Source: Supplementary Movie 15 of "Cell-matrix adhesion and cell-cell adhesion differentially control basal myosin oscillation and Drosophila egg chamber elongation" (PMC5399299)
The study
The authors disturb cell-matrix or cell-cell adhesion in the follicle cells, the epithelium surrounding the germline cysts, and examine myosin II at the basal side of these cells and egg chamber shape. Earlier work showed that basal myosin intensity oscillates at stages 9-10.

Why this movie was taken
It belongs to the optogenetic experiments. The cells express LARIAT, a tool designed to trap GFP-tagged proteins in clusters under blue light; here the target is E-cadherin-GFP, a cell-cell adhesion protein. A matching movie without LARIAT is the control. Live dissected egg chamber, confocal, basal focal plane about 1 µm beneath the basal surface. The 488 nm laser both images GFP and activates LARIAT at each time point. Left panel: merge, E-cadherin-GFP green, MyoII-mCherry (myosin regulatory light chain) red; middle: E-cadherin alone; right: MyoII alone. One frame every 30 s, clock 0' to 30'. Scale bar 5 µm.

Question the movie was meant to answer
Do the E-cadherin and basal myosin signals change in amount, location or dynamics during blue-light illumination, and if so how?

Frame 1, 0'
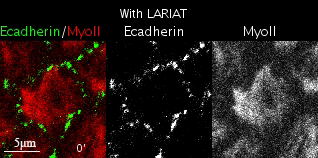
Follicle cells form a single-layered epithelium around the germline, with their basal surface against the basement membrane. In earlier work on stages 9-10, actomyosin bundles on this surface, anchored to matrix through integrins, contracted and relaxed in cycles of several minutes, squeezing the egg chamber's girth and favouring its elongation. E-cadherin is most concentrated in the apical adherens junctions, but a smaller pool lies along the lateral contacts, and this focal plane catches its basal end. Blue light should make LARIAT cross-link E-cadherin-GFP into clusters, testing whether the basal myosin network depends on cadherin adhesion between neighbours.

At the start, E-cadherin outlines one whole cell as a broken row of puncta and short streaks, with almost none in the cell interior. That patchiness may be normal this far from the apical belt, and because the imaging laser also triggers LARIAT, this frame is not strictly a dark baseline. MyoII spreads across the basal cortex inside that outline, densest on one side and reaching toward a vertex, and weaker in the middle and on the opposite side. Neighbours carry patches of different strength, as expected if cells are at different phases of their cycles, though a single frame cannot show oscillation.

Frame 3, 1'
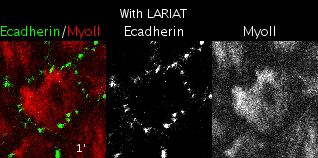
E-cadherin along the cell's lower contacts gathers from streaks into rounder, separate clusters within a minute. The long streak near the lower vertex shortens by 0.5', then separates into discrete puncta strung along the cell edge, while a shorter streak on the opposite side of the base condenses into one spot. This is fast enough for LARIAT cross-linking, which in fly S2 cells begins within 30 s (PMC6406598), but separate puncta are also the normal look of E-cadherin at this depth in cells without LARIAT. The clusters do not gain signal as they round up: E-cadherin along the outline falls by about a tenth in this first minute, with none appearing in the interior. Adhesion need not have failed yet.

MyoII is redistributing without a common trend. In the central cell it gathers into a broader, denser patch beneath the upper vertex, while a neighbour's strong patch fades and another neighbour's strengthens. That fits out-of-phase basal contractions, although one minute is too short to show a cycle or a response to cadherin clustering.

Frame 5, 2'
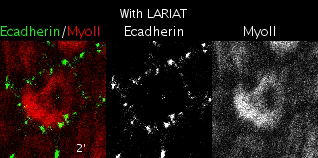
The central cell is shifting its basal myosin from one side of the cortex to another rather than simply gaining or losing it. The MyoII patch beneath the upper vertex thins and fades to a faint arm, while the dense side patch extends step by step along the lower edge. By 2' it forms a crescent that reaches the E-cadherin clusters there, around a myosin-poor centre. Local assembly at the lower edge with disassembly above is the likelier cause, because in other work basal myosin spreads little sideways and mainly exchanges with the cytoplasm, under ROCK and myosin phosphatase that themselves pulse (PMC5865161). Flow of the network could still contribute. Neighbours remain out of step: the patches in the upper-left and lower-left cells fade while the one above strengthens.

E-cadherin on the upper contact goes from several streaks to an elongated cluster and then one compact spot, but it loses about a quarter of its signal there, so dispersal or bleaching is part of the change as well as condensation. Puncta on the right-hand contact also grow fainter, but the outline persists. Myosin extending toward clusters at one edge but withdrawing from the upper contact argues against a simple local coupling so far.

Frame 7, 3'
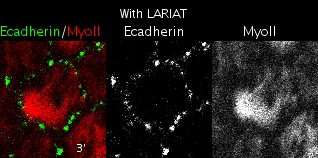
The central cell now concentrates its basal myosin into one dense patch on its left side. The MyoII crescent withdraws from the lower-right contact, leaving a myosin-poor strip inside the E-cadherin clusters it reached at 2', while the arm toward the upper vertex thins to a faint strand by 3'. The left patch brightens as the other parts thin, which fits network contraction toward that side, though local assembly there with disassembly elsewhere would look similar. Across the lower-right contact, the neighbour builds up MyoII in streaks as the upper neighbour's patch dims, so the cells remain out of phase.

E-cadherin clusters keep remodelling along the contacts rather than only growing. The compact upper spot gives way to another farther left plus small puncta, the lower-right clusters spread into a short chain, and the right-hand puncta noted as fading at 2' are distinct again, so that was not lasting loss. The outline persists, and myosin's accumulation beside weak puncta again argues against simple local coupling.

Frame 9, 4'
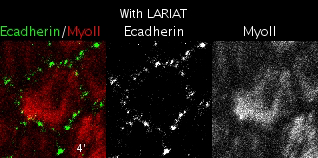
The central cell starts to disperse the basal myosin it had concentrated on its left side. The MyoII patch dims slightly by 3.5' and clearly by 4', shrinking toward the lower-left edge. Meanwhile the faint upper strand broadens and another arm extends up the right side toward the upper-right vertex, leaving a ring-like network around the myosin-poor centre. This is probably the relaxing phase of a pulse, with myosin inactivated and released in the patch while weaker bundles reassemble elsewhere; spreading of the network could contribute. Bleaching cannot explain it alone, because the lower-right neighbour's MyoII strengthens into thick streaks over the same minute.

E-cadherin stays on the contacts as remodelling clusters. The compact upper spot loosens into smaller puncta, while the lower-right chain and the cluster at the vertex below barely change. Myosin therefore falls on the left without obvious E-cadherin loss beside it, so this drop need not reflect failing adhesion.

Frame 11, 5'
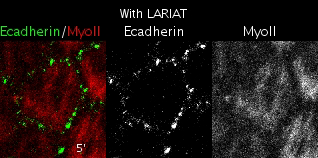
The central cell continues its relaxation, losing most of the dense basal myosin it held on the left at 3', and its base begins to widen. The MyoII patch fades at 4.5' and again by 5', leaving a weak band along the lower-left side and thin, roughly parallel strands reaching toward the upper contact. The strands do not brighten enough to account for the loss, so net release of myosin from the cortex, probably as ROCK falls and myosin phosphatase acts, now fits better than spreading alone. The E-cadherin outline encloses roughly 52 µm² over the first three minutes and 56 to 58 µm² by now, as expected if that myosin had been holding the base contracted. The right-hand neighbour does the opposite, building a streak at 4.5' into a dense patch by 5', while the lower-right neighbour stays strong, with slight dimming at the end. Pulsing thus continues out of phase under blue light.

Between the central cell and that rising neighbour, loose E-cadherin puncta compact into a bright spot, and the lower-right chain remains. LARIAT cross-linking or the neighbour's pull could compact them; the outline persists, with no visible gap opening between the cells.

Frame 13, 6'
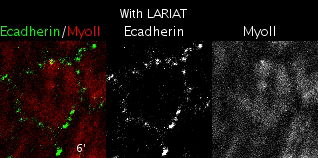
The right-hand neighbour is already relaxing after its brief myosin peak: its dense MyoII patch dims by 5.5' and breaks into weaker remnants by 6'. The lower-right neighbour and the central cell's lower-left band also fade, so several cells seem to lose basal myosin together. Part of this is imaging, since even the emptiest regions dim by about a fifth in the half minute after 5', but the denser patches lose proportionally more. The central cell's upper strands do not fade with the rest. They thicken into two modest patches near the upper contact, one ending in a small focus beside an E-cadherin cluster, which suggests renewed local assembly, perhaps the start of another pulse.

E-cadherin on the right-hand contact keeps most of its signal at 5.5', then loses the bright spot seen at 5' and returns to weak puncta by 6', as the neighbour's myosin falls. That fits relief from its pull, though one coincidence proves little, and it shows that such compaction is not yet stable LARIAT trapping. The lower-right clusters persist, the lower-left ones weaken, and the outline remains.

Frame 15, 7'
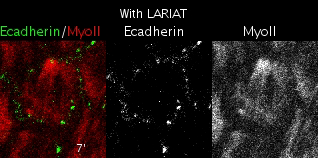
The central cell begins a new basal myosin pulse, about four minutes after its left-side peak and at a different site. The patch beneath the upper contact brightens by 6.5' and by 7' is a dense cap from which strands fan into the cell, while a small MyoII focus appears near the lower-left E-cadherin puncta. Bundles are probably recruiting myosin where they anchor near the cell edge; in other work a wave of ROCK starts at the basal junction and precedes myosin by about a minute (PMC5865161), which would fit a start beside a contact. The left neighbour also strengthens markedly, and the lower-left one gains a patch, so pulsing continues under blue light.

E-cadherin weakens by about 30% within a minute, most clearly along the upper contact, and the lower-right chain thins to a few spots, though the outline remains traceable. Because even the MyoII background brightens as E-cadherin dims, a slight basal focus shift probably contributes, so this is not yet evidence of E-cadherin loss. The rebound also means the shared myosin dimming at 6' was not mainly bleaching.

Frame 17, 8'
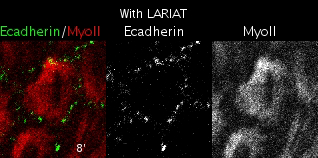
The central cell's new pulse is spreading from its starting cap across the left half of the basal cortex, and the base contracts with it. MyoII extends down from the upper contact by 7.5', and by 8' it forms a dense, sharply bounded band from that vertex to the lower edge, leaving a myosin-poor slit right of centre. Because the left side gains signal while the cap stays bright, new recruitment, probably behind a spread of ROCK, fits better than simple flow from the cap. The E-cadherin outline shrinks from roughly 57 to 51 µm² as this happens, so these bundles are probably pulling on the cell edge and the contacts still follow. The lower-left neighbour also builds its patch into a strong crescent, while the left neighbour declines from its peak, so the cells remain out of phase.

E-cadherin recovers only partly from the drop at 7': clusters stand out again on the upper contact, where the cap meets it, and at lower right, but the outline stays about a fifth weaker than at 6'. Lower-left puncta condense into a bright spot, while those on the left contact stay sparse. The weak left contact beside strong myosin still argues against strict local coupling.

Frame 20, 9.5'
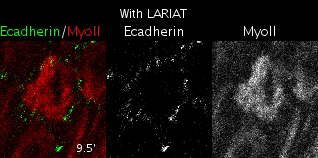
The central cell carries its pulse around the basal cortex, which now holds a hook of myosin about two and a half minutes after the cap began to form. MyoII builds on the right of the myosin-poor slit from 8.5', and by 9.5' a dense strand there joins the left band along the lower edge, while the upper-right arm fades and the cap narrows. Gain on one side with loss on another fits a travelling zone of assembly, probably led by ROCK, though network contraction could sharpen the strands. The base stays near its smallest so far, about 50 µm², while this network is strong. The lower-left neighbour relaxes, its crescent nearly gone by 9.5'. The right neighbour gathers its oblique streak into a compact patch without gaining myosin overall, so the cells stay asynchronous.

E-cadherin's lower-left spot lasts to 9', then loosens into scattered puncta, and the upper clusters dim. The lower-right chain and the cluster at the vertex below persist, but the whole outline now carries about half of its starting signal. Some clusters are long-lived, as LARIAT trapping would predict, but none grows as others disperse. The central cell still assembles a full basal pulse.

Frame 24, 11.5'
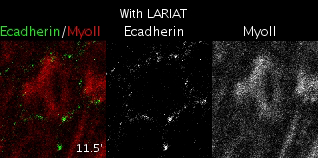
The central cell is relaxing from its second basal myosin pulse, roughly six minutes after it relaxed from the first, a spacing that resembles the oscillations known from stages 9-10. The MyoII hook holds until 10', then dims along the lower-left by 10.5' and along the right strand and lower edge by 11', leaving a thinner upper band, a small left patch and a weak lower tail. The base widens again as this myosin leaves, from about 50 to 56 µm², so contraction and release of the cell edge follow the pulse. The band near the starting cap is the most persistent part, which weakens the travelling-zone idea at 9.5' and suggests that bundles there are more stably anchored or stay activated longer. The right neighbour meanwhile builds a narrow column into a broad, dense patch, so global bleaching or focus loss cannot explain the central fall.

E-cadherin's scattered lower-left puncta align into a row along the lower contact from 10', and the lower-right chain now reaches the next vertex, although the outline as a whole weakens by about a fifth. Myosin leaves this edge while its contact can still be traced, so release does not require complete cadherin loss.

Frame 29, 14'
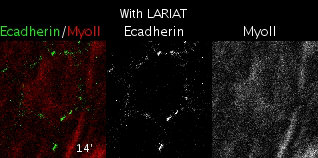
The central cell completes its relaxation, releasing most of its remaining basal myosin. The upper MyoII band drops sharply by 12', the lower hook holds until about 12.5' then breaks into small foci, and by 14' only a faint upper-left strand stands out from a diffuse haze. No receiving patch appears in this cell, so net disassembly, probably as ROCK falls and myosin phosphatase acts, fits better than flow. The upper contact moves outward by about 0.7 µm and the base reaches about 58 µm², as expected when the myosin that held it contracted is gone. The right neighbour reorganises as it declines: its broad patch narrows to a thin column, then by 13.5' is a long bundle, roughly parallel to the lower-right neighbour's, which strengthens. Myosin may therefore persist on a few aligned, matrix-anchored fibres, and that gain argues against general bleaching of MyoII.

E-cadherin forms short rods at lower right and bright spots above, while the chain's far end scatters. The outline has sunk to about a third of its starting signal, so these spots are what remains of a fading contact rather than clusters that are growing.

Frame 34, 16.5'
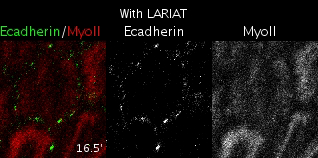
Pulsing passes to the neighbours while the central cell stays relaxed, with its base wider than at any time so far. The lower-left neighbour recruits myosin fast: its cortex is nearly bare at 15', carries a broad MyoII arch by 15.5' and a denser one by 16.5', about eight minutes after its crescent at 8'. The arch surrounds a myosin-poor centre, so bundles probably assemble near the cell margin as ROCK rises there. The right neighbour rebuilds from its upper end from 14.5', and the patch spreads downward, roughly four minutes after its last peak. The lower-right neighbour's bundle persists but weakens, gaining a bent tip near the upper contact by 16'.

The central cell's upper-left strand nearly disappears by 16.5', and its base widens to about 64 µm² as the upper contact moves a further 0.7 µm outward. Loss of its own myosin, with pull from the active neighbours, probably explains this; the outward step of the left contact may be mostly drift.

E-cadherin holds near a third of its starting level. The lower-right rods become compact spots and the vertex cluster endures, while upper puncta scatter. Strong new pulses in the neighbours show that this low cadherin signal has not abolished basal myosin assembly.

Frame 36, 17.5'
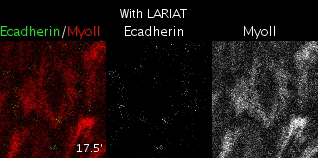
The central cell appears to recruit basal myosin again after several quiet minutes, about ten minutes after its last pulse began. A faint MyoII column lengthens down its right side by 17', then by 17.5' a broad left patch and a V-shaped band meeting near the lower E-cadherin cluster surround a myosin-poor centre. Renewed ROCK activity probably drives this assembly.

Most of the step at 17.5' is shared by the whole field, however. Within one interval the E-cadherin outline loses about 60% of its signal, including the long-lived vertex cluster, while the MyoII background rises by about 60% and structures in several cells sharpen. Such opposite jumps point to a sudden focus shift toward the basal surface, away from the lateral cadherin; real cadherin loss would need the signal to stay low after that. The central left patch still gains about three times its previous level above background, more than the shift alone explains.

The lower-left neighbour is relaxing: its arch loses the right limb by 17' and keeps a narrower left one, and the right neighbour loses its lower part. These falls run against the shift, so the cells stay out of phase. The lower-right bundle's brighter tip may mostly be better focus.

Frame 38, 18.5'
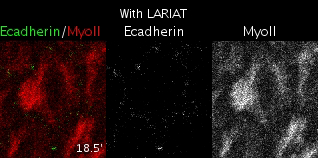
The central cell is focusing its new pulse into one dense myosin patch on the left, close to where its first pulse peaked at 3'. The diffuse left MyoII signal becomes compact and bright by 18' and denser by 18.5', joined to a strand toward the upper contact. Because the background holds steady after 17.5', this gain is real assembly. Meanwhile the lower V breaks down to a faint tail and the right column keeps mainly its upper part. Contraction toward the left could draw myosin in, but local recruitment with release elsewhere, probably set by uneven ROCK, fits too. The return to this site hints at a favoured place for assembly or anchoring. Unlike the pulse at 8', this one is not accompanied by clear shrinkage of the base, perhaps because so little of the cortex takes part.

The neighbours decline: the lower-left limb thins, the right patch fades to a column, and the lower-right bundle's tip dims, so a focus shift alone cannot explain the central gain.

E-cadherin stays as low as at 17.5' and sparse along most contacts, and the lower cluster where the V met disperses. Only the vertex cluster below recompacts, with another spot at upper left. Strong myosin again builds beside weak cadherin.

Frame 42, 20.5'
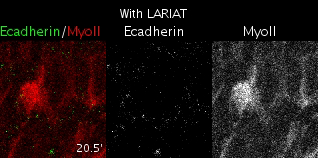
The central cell holds its third pulse as a compact knot instead of releasing it. Its left MyoII patch softens slightly around 19.5', then is tight and bright again by 20.5', more than two minutes after it condensed; the similar patch at 3' was dispersing within a minute. The right column extends downward, becomes a diffuse patch by 20' and then nearly vanishes, and the lower tail fades. Sustained ROCK activity at the left site, with release elsewhere, probably explains this; inward contraction could help, though the right column shows no clear flow toward the knot. The dense part now occupies only about 15% of the base, half the share it took in the earlier pulses, and the outline does not clearly shrink around it.

The lower-right neighbour's long-lived bundle now fades steadily, so the persistence suggested at 14' is not permanent. The right neighbour narrows to a thin strand with a bright foot near its lower end, perhaps an anchoring site.

E-cadherin remains scattered, weak puncta that come and go from frame to frame, at about a fifth of the starting signal, while the vertex cluster endures. Puncta on the left contact flicker beside the knot without a lasting trend, so the held myosin coincides with neither clear cadherin loss nor recovery.

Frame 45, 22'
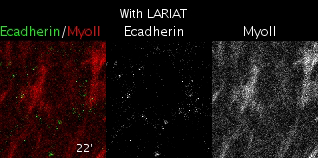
The central cell releases its third pulse, dissolving the myosin knot it had held for about three minutes. The MyoII knot shrinks at 21', dims clearly by 21.5', and by 22' leaves an oblique band running from the lower left toward the upper contact. The outer, left part of the knot goes first, while myosin along the strand axis stays, so myosin is probably released as ROCK falls and phosphatase acts, leaving bundles that are more stably anchored. Some spreading along those bundles could contribute.

The right neighbour starts a new pulse, roughly six minutes after its last patch. Its thin strand gains a bright upper end at 21.5', then a dense patch there and a wider column by 22', while the foot dims, so the foot was not where this pulse began.

E-cadherin puncta become more distinct on the lower contact from 21' and on the right contact by 22', and the vertex cluster endures. The knot therefore dissolves without visible cadherin loss around the cell.

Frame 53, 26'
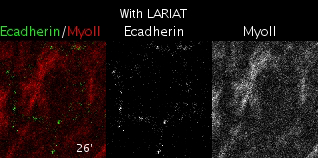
The right neighbour completes a strong, localised pulse, while the central cell starts to rebuild its basal myosin. The neighbour's upper MyoII patch is densest around 23.5', as its lower column thins, then dims by 24.5' and is gone by 25.5', about four minutes after it began. Inward contraction or local recruitment with release below could concentrate it; a thin strand remains, probably a more stably anchored bundle. The left neighbour pulses next, peaking around 25' to 25.5', so the cells still take turns.

The central cell's residual band brightens modestly on the left by 24.5', then lengthens and bends along the upper contact into an arch by 26', suggesting renewed ROCK activity. Its base has widened slightly further, to about 67 µm², since the knot dissolved. The lower-right bundle strengthens again around 24' before fading, so its decline at 20.5' was not steady loss.

E-cadherin puncta line the right contact around 23.5', then become sparse by 26', while the lower row and vertex cluster persist. The outline carries about a quarter of its starting signal, yet myosin still assembles and disassembles.

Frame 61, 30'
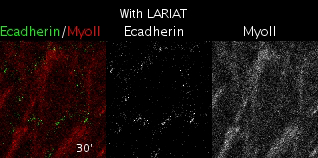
The central cell finishes a fourth, weaker basal pulse and relaxes again. Its MyoII arch becomes a dense cap beneath the upper contact at 26.5', then fades through 28.5', left patch included. A brief, modest rebuilding of the cap follows at 29.5', and a thin cable runs from it to the lower-left edge by 30'. Myosin probably leaves as ROCK falls and phosphatase acts, while aligned, matrix-anchored bundles retain some. The base stays near 67 µm² through this pulse, so it no longer contracts visibly. The lower-right neighbour pulses out of phase, building from 27.5' to a dense, blunt-ended bundle at 28.5' to 29' before weakening; the lower-left neighbour brightens its bundle tip by 30'.

E-cadherin scatters along the lower contact around 28.5', then gathers into short clusters by 30', some near those bundle tips; tension or LARIAT could do this. The outline regains the level it had before the jump at 17.5', about 30% of the start, so that jump was mostly focus, but the earlier decline is never recovered. Basal myosin keeps pulsing without visible gaps between cells. Successive central peaks are smaller, but bleaching and focus also differ, so an effect of LARIAT on myosin level or rhythm needs many cells and the control.

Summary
Follicle cells contract their basal surface with actomyosin anchored to the matrix, and E-cadherin links neighbours laterally; the basal end of that contact lies in this plane. Throughout blue-light illumination, cells kept assembling and releasing basal myosin, out of phase with each other. The central cell concentrated MyoII on its left at 3', relaxed by 5', built a cap at 7' that became a hook by 9.5', and was almost empty by 16'. It condensed a compact knot at 18.5' to 20.5', then formed a weaker cap at 26.5' and kept only a thin cable by 30'. Peaks came about 5 to 10 minutes apart. Uneven ROCK and myosin phosphatase activity probably drives them; in other work these pulse while Rho1 does not (PMC5865161). The base followed the first two pulses, from about 52 µm² to 58 on relaxing, 50 in the second pulse and 64 when myosin was lowest. It then stayed wide, near 63 to 67 µm², through two weaker pulses. E-cadherin declined along the contacts to about a third of its start by 14'. It fell further in one step at 17.5', when the focus shifted, and returned only to about 30% by 30'. No gaps opened between cells.

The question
Partly answered. E-cadherin changes mainly in amount: puncta shrink and fade on the contacts, without growing clusters and without obvious internal ones. The same junctional puncta exist in the no-LARIAT movie, so punctateness itself is not the effect. That control keeps about 80% of its E-cadherin signal at 14' to 17' and 70% at 20', against about 34% here before the focus step, so bleaching at the control's rate does not explain the loss. Removal or dispersal by LARIAT is the likelier cause, but expression, display and focus differ between two single samples. Basal MyoII remains dynamic, so reduced cadherin does not stop pulsing. Its location differs: at peaks the dense part covers about 15 to 45% of this cell's base, narrowest in the knot, against about half or more in the control cell, whose peaks also recur regularly, about every 8.5 minutes. That fits a cadherin influence on where basal myosin assembles, but some difference is present from the first frames, and one cell each cannot settle level or period.

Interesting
First, the base contracts with the first two pulses but not clearly with the later two, which are weaker and more localised. Cadherin loss could uncouple the bundles from the cell edge, or the bundles may simply pull less. I am confident of the early widening and contraction, much less of the cause, because the focus shift at 17.5' separates the two periods. A membrane marker with area-myosin correlation in many cells, with and without LARIAT, would test it.

Second, basal myosin across the field becomes more aligned: broad webs in the first six minutes give way to roughly parallel bundles later, with little such trend across the control field. In the control cell, however, bundles also appear whenever it relaxes and merge into a web when it contracts, so part of this may only reflect falling myosin. Confidence is moderate; imaging actin and integrin, compared at equal myosin level, would test it.

Third, the central cell reuses assembly sites: the left side at 3' and 18.5', beneath the upper contact at 7' and 26.5'. Local ROCK activation or stable anchors could favour these places. Confidence is moderate with one cell; a ROCK reporter and a paxillin or talin marker across many cells would test it.

